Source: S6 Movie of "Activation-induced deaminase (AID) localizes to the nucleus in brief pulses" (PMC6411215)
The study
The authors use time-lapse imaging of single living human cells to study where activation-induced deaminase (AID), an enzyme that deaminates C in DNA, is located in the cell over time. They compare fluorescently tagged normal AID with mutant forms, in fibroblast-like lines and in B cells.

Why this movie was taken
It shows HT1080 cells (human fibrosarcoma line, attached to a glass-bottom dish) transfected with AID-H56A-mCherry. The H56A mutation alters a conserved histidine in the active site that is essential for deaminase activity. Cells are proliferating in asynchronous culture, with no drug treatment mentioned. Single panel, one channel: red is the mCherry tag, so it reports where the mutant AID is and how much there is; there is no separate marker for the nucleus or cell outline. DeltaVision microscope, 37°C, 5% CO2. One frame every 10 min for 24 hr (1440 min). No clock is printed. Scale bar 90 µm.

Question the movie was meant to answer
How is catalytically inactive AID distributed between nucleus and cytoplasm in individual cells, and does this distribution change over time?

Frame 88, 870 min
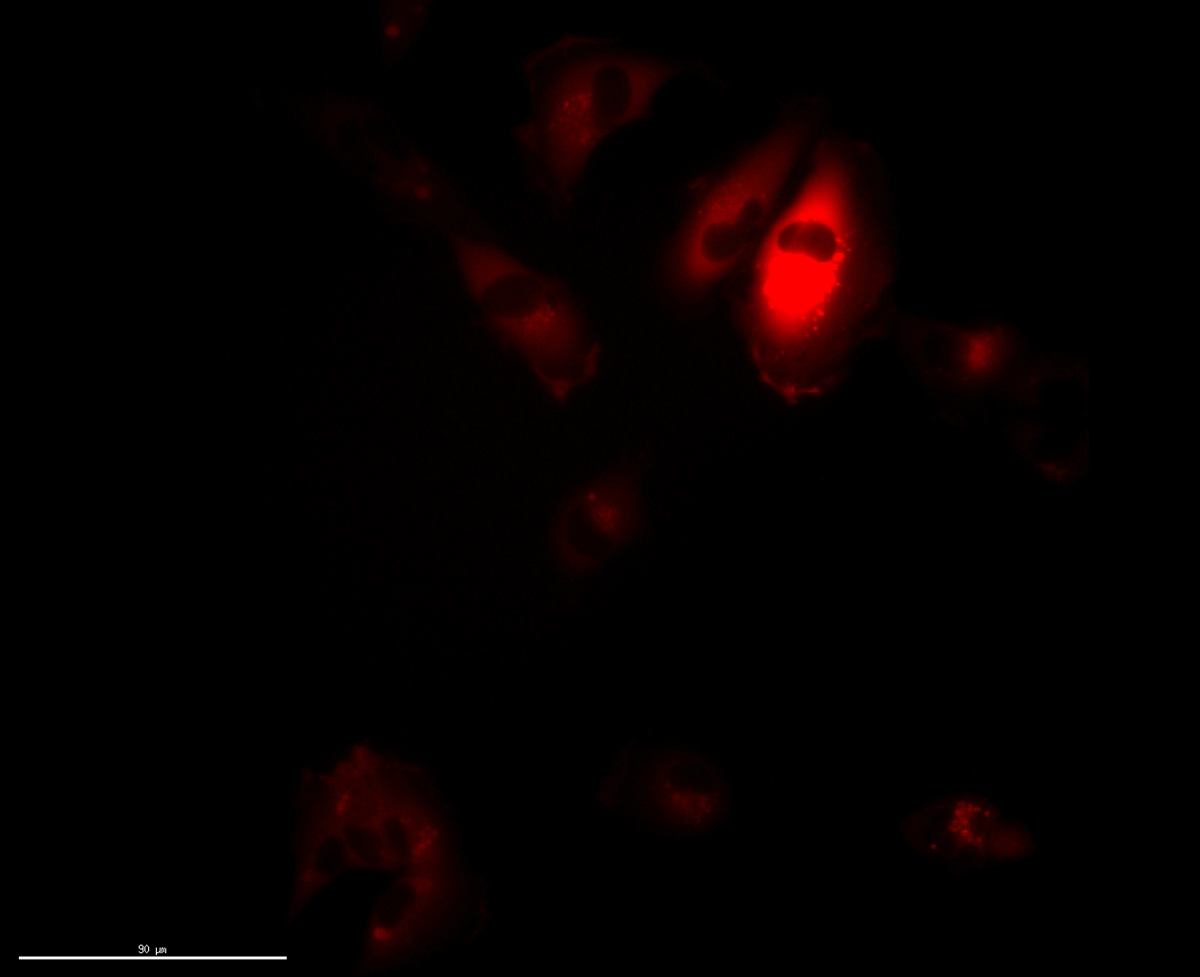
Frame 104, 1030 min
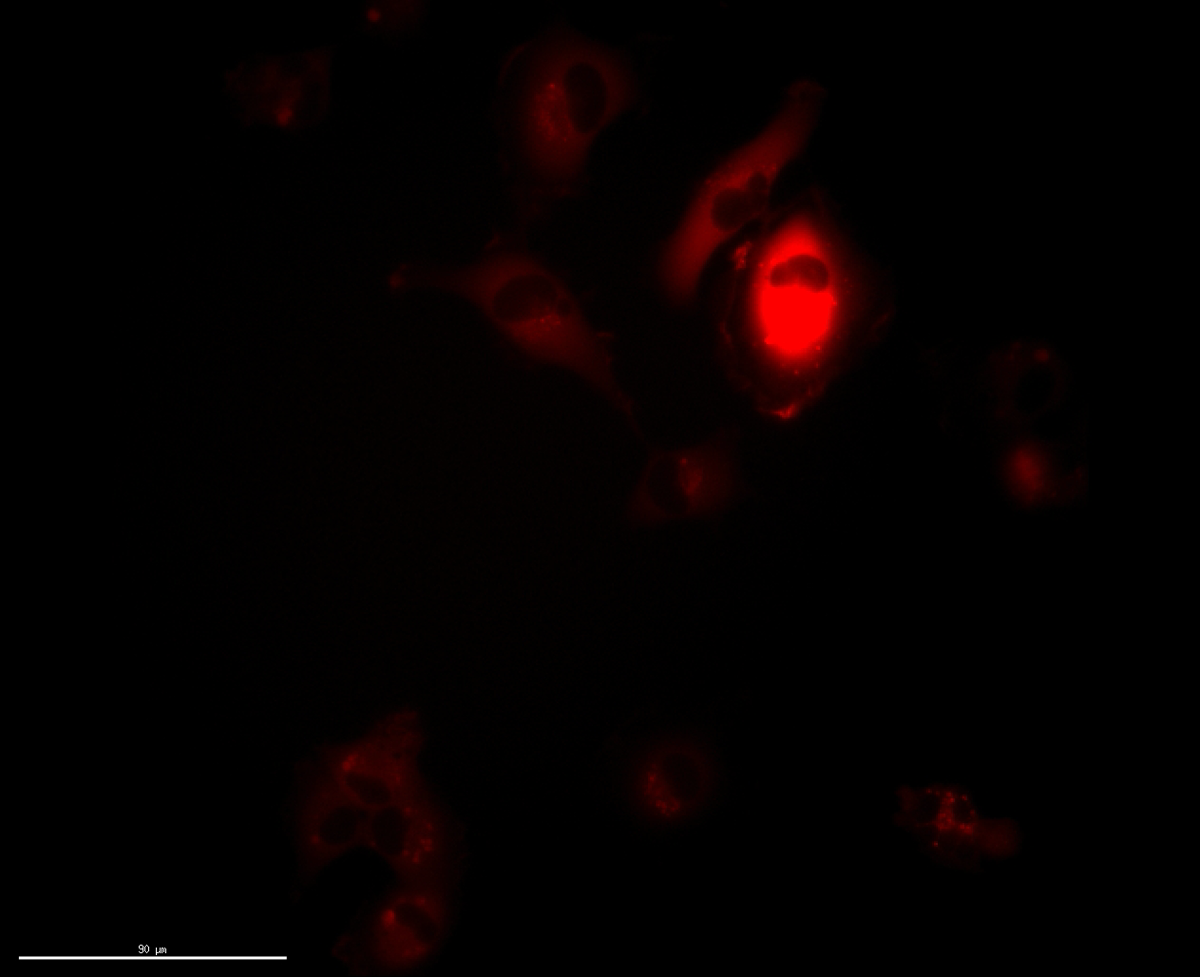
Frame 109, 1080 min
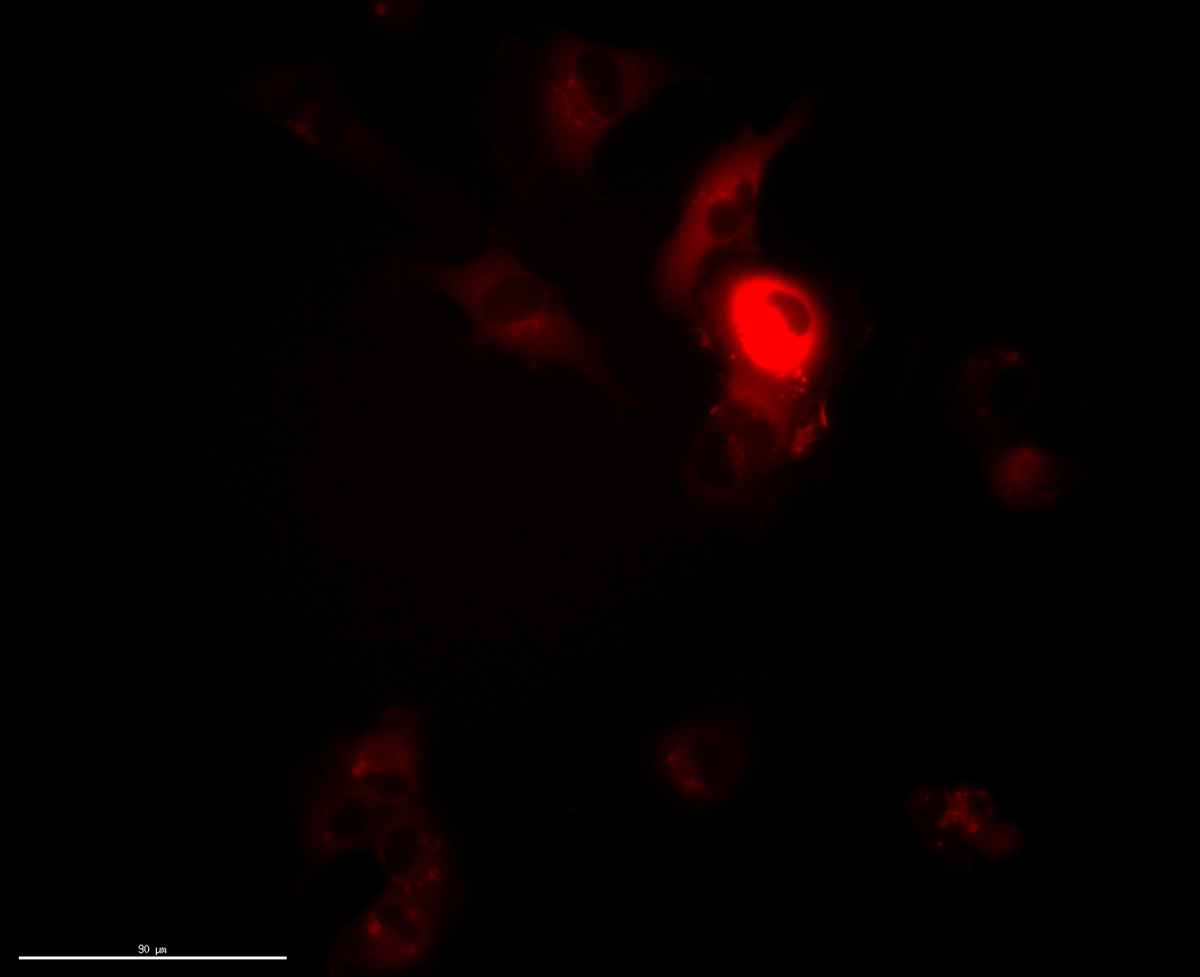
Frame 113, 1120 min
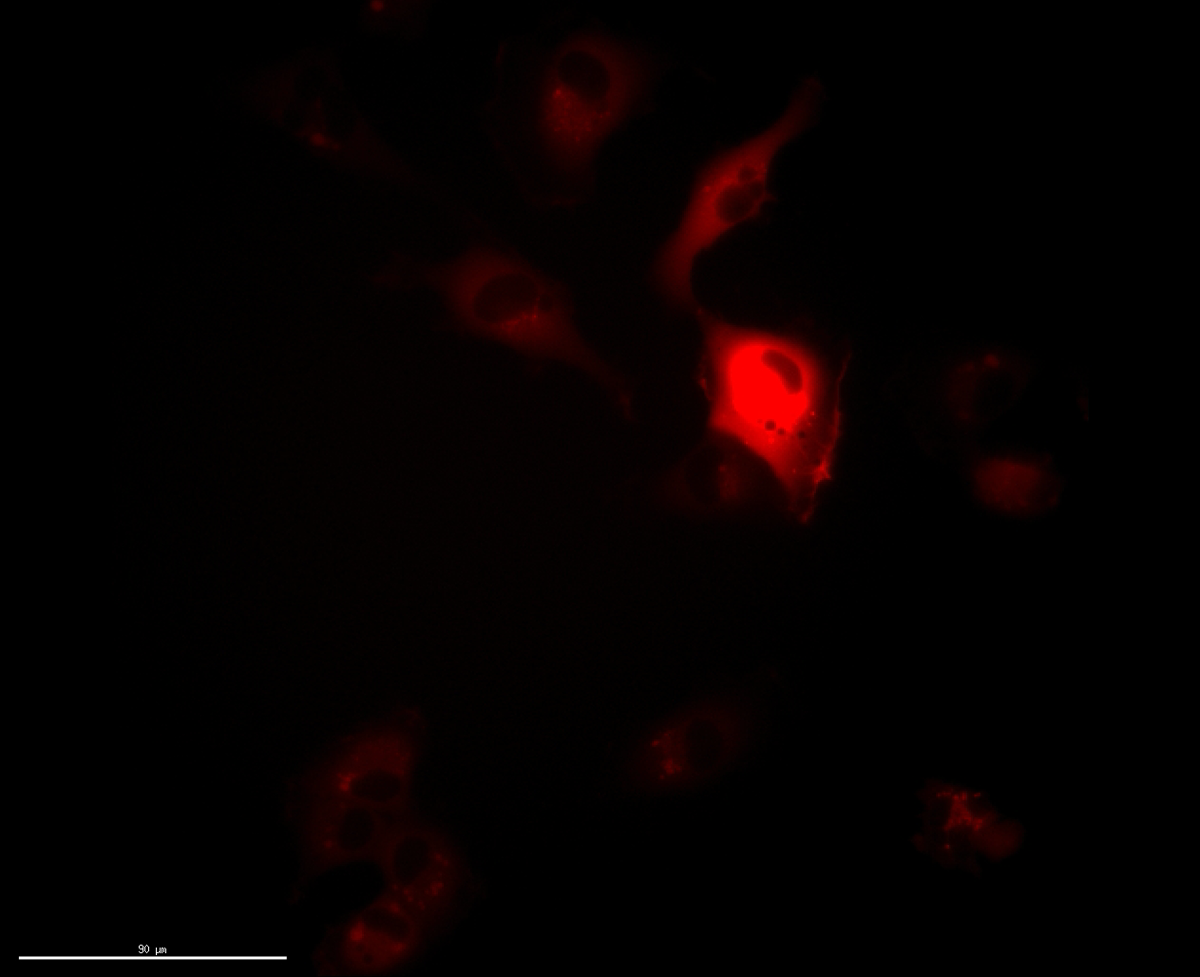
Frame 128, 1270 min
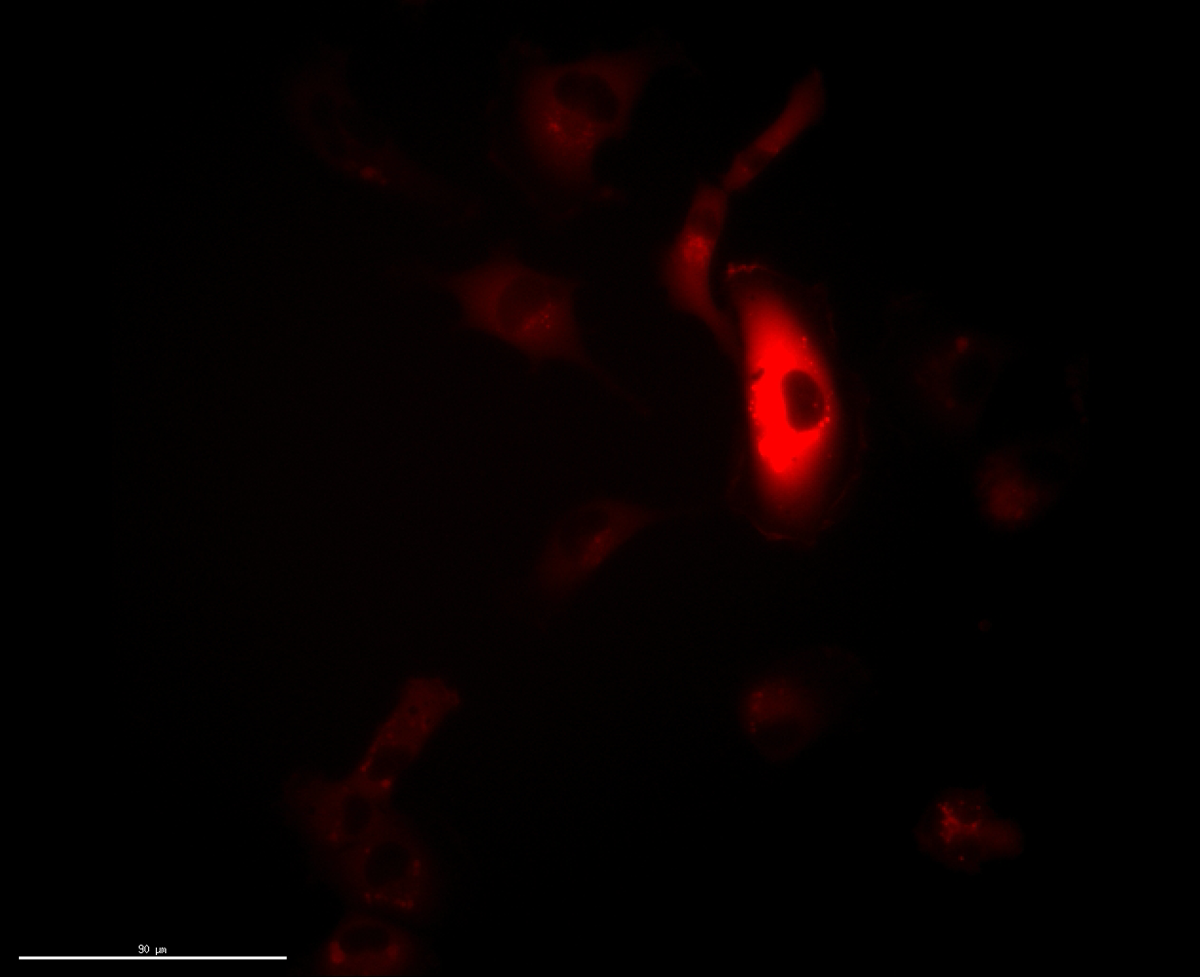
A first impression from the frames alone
A nucleus and its small satellite compartment fill with inactive AID and clear together. From 1030 to 1040 min nuclear tag rises by about two-thirds to match the cytoplasm, and it is back to its earlier level by 1070-1080, with little change in area, total tag or puncta sharpness. The small dim oval beside the nucleus disappears and returns on the same schedule. This separates two explanations. If the oval is a connected lobe, one envelope tear could fill both. If it is a separate micronucleus, one local tear could not, and a cell-wide change in import, export or retention would be needed. Brief nuclear access by AID fits the study's topic and may be what the authors report; the satellite behaviour is the part that could tell mechanisms apart. A vacuole is less likely because it would not be expected to admit cytosolic AID and expel it again.

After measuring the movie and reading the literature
A nucleus and its side bulge fill together
In one human tumour cell, an inactive DNA-editing enzyme suddenly fills the nucleus and a small dark oval beside it and then clears over tens of minutes; a two-colour movie from the same paper suggests, without proving, that the nuclear envelope briefly leaks.

The tests that would decide the cause are missing: no unrelated nuclear reporter, no DNA or lamin marker, and no pulsing cell with a clearly detached satellite. What follows separates what is seen from what is inferred.

A nucleus normally keeps most AID out. In one S6 cell that exclusion fails between 1030 and 1040 min: nuclear signal rises 58% in one frame, stays high for three frames, and largely clears by 1070 min. The small oval beside it loses contrast in the same frames and regains it more slowly. Cell area and total barely change, and Golgi spots and neighbours remain sharp, although whole-cell contrast drops by a quarter and the spots overlie part of the nucleus. The first reader's observation therefore stands.

The same nucleus filled three times. The oval was not visible before the first fill, appeared around it, lasted about 16 hours, and lost contrast in both later fills. A structure born in interphase around a fill fits a bleb better than a micronucleus left by mitosis, but DNA and connection were not seen.

Two colours help. In S10 I measured four events in three cells. Green AID entered in all four. Red, export-deficient AID left the nucleus clearly in the same frame in two, partly in one, and hardly in one. In three of three events in lobed nuclei, the side lobe filled too, and it held nuclear protein. Two-way movement favours a leaky barrier over switched export. Yet green overshoots the cytoplasm, up to about 1.5-fold in S7 Fig, and red never equilibrates. Thickness and a short leak could explain both, but this is untested, and regulated retention or pore permeability remains possible.

The paper reports the pulses and the reciprocal loss, and leaves mechanism open; it does not discuss rupture or side lobes. Fig 3, Fig 5, S3 Fig, S7 Fig and S1 Table were opened. The nearest opened paper describes long-lived HT1080 blebs that rupture; rupture recovery of tens of minutes is also known. What is left as new is applying this to AID and the co-filling oval; three searches found no such link.

I put rupture at 0.7 for the S6 cell and a connected bleb at 0.5. I claim nothing for the paper's other pulses. An NLS reporter beside AID, with a DNA label and a rupture marker at one-minute intervals, would settle it.

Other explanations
1. Regulated change in AID import, export or retention (the paper's frame): about 0.25. For: GFP overshoot above cytoplasm, weak red loss in 1 of 4 events, similar durations across mutants. Against: same-frame opposite movement in 2 of 4 events, including a protein lacking CRM1 export. A change in nuclear retention or pore permeability is not excluded.
2. Oval is a separate micronucleus or a lobe never torn itself, filled through a cell-wide change: about 0.2. For: no DNA marker, connection not seen in S6. Against: appears in interphase around the first fill.
3. Two independent tears: below 0.05; needs coincidence in 2 of 2 S6 events.
4. Focus, rotation or overlying cytoplasm hiding the oval: about 0.1. For: 25% loss of whole-cell sharpness, Golgi spots over the nucleus. Against: spots and neighbours remain sharp; nucleus rises too; repeats at f62.
5. Vacuole: about 0.03; in S10 the side lobes hold nuclear mCherry, but S6 has no such marker.
6. Mitosis or death: excluded for this event; cell stays spread until about f130.
These overlap (1 with 2) and need not sum to 1.

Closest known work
Nearest opened: PMC13761373 (passages). HT1080 blebs form before rupture in over 80% of resolvable events and last until mitosis in over 75% of nuclei; in MEFs over 70% of ruptures come within 25 min of bleb formation, and repeated ruptures occur in one bleb. Same: cell line, long-lived side bulge, repeated events. Differs: NLS-GFP reporter, no AID.
PMC4962089 (passages): repeated ruptures in lamin A/C-knockout cells, recovery half-times 13 +/- 6 and 67 +/- 43 min. Differs: cell type, lamin loss.
PMC6411215 (opened, source): pulses and reciprocal F193A loss are already reported there; side lobe and rupture are not.
Not opened: PMC8657813 (abstract); PMC3342953, Vargas 2012 (unavailable; lead only).
Left as new: the co-filling side oval and the rupture reading for these AID events. Three AID/APOBEC searches found no paper making that link.

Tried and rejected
Bright-pair left cell: no fill at f104-109. Its oval separates and pales from f111, but my main-nucleus points slid into cytoplasm at f112-116, so it is not used as an independent-filling case. Bright neighbour: saturated. S10 lower-left cell with a detached satellite, sought as the discordance control that would test connection: no clear pulse, so that test is missing. 'Side lobe leads': seen at S6 f62 and S10 f111 (105 vs 67), but at S10 f31-32 both parts fill together, and at f20 and f105 no order is resolved; so 2 of 5 events, too few to place a tear. S10 f31-37 is also overlapped by a neighbour. Earlier draft leaned on conserved red total; dropped because the main lobe is saturated. S7 crops missed a clear event and S1 crops showed mainly division. Closed-dip detector failed.

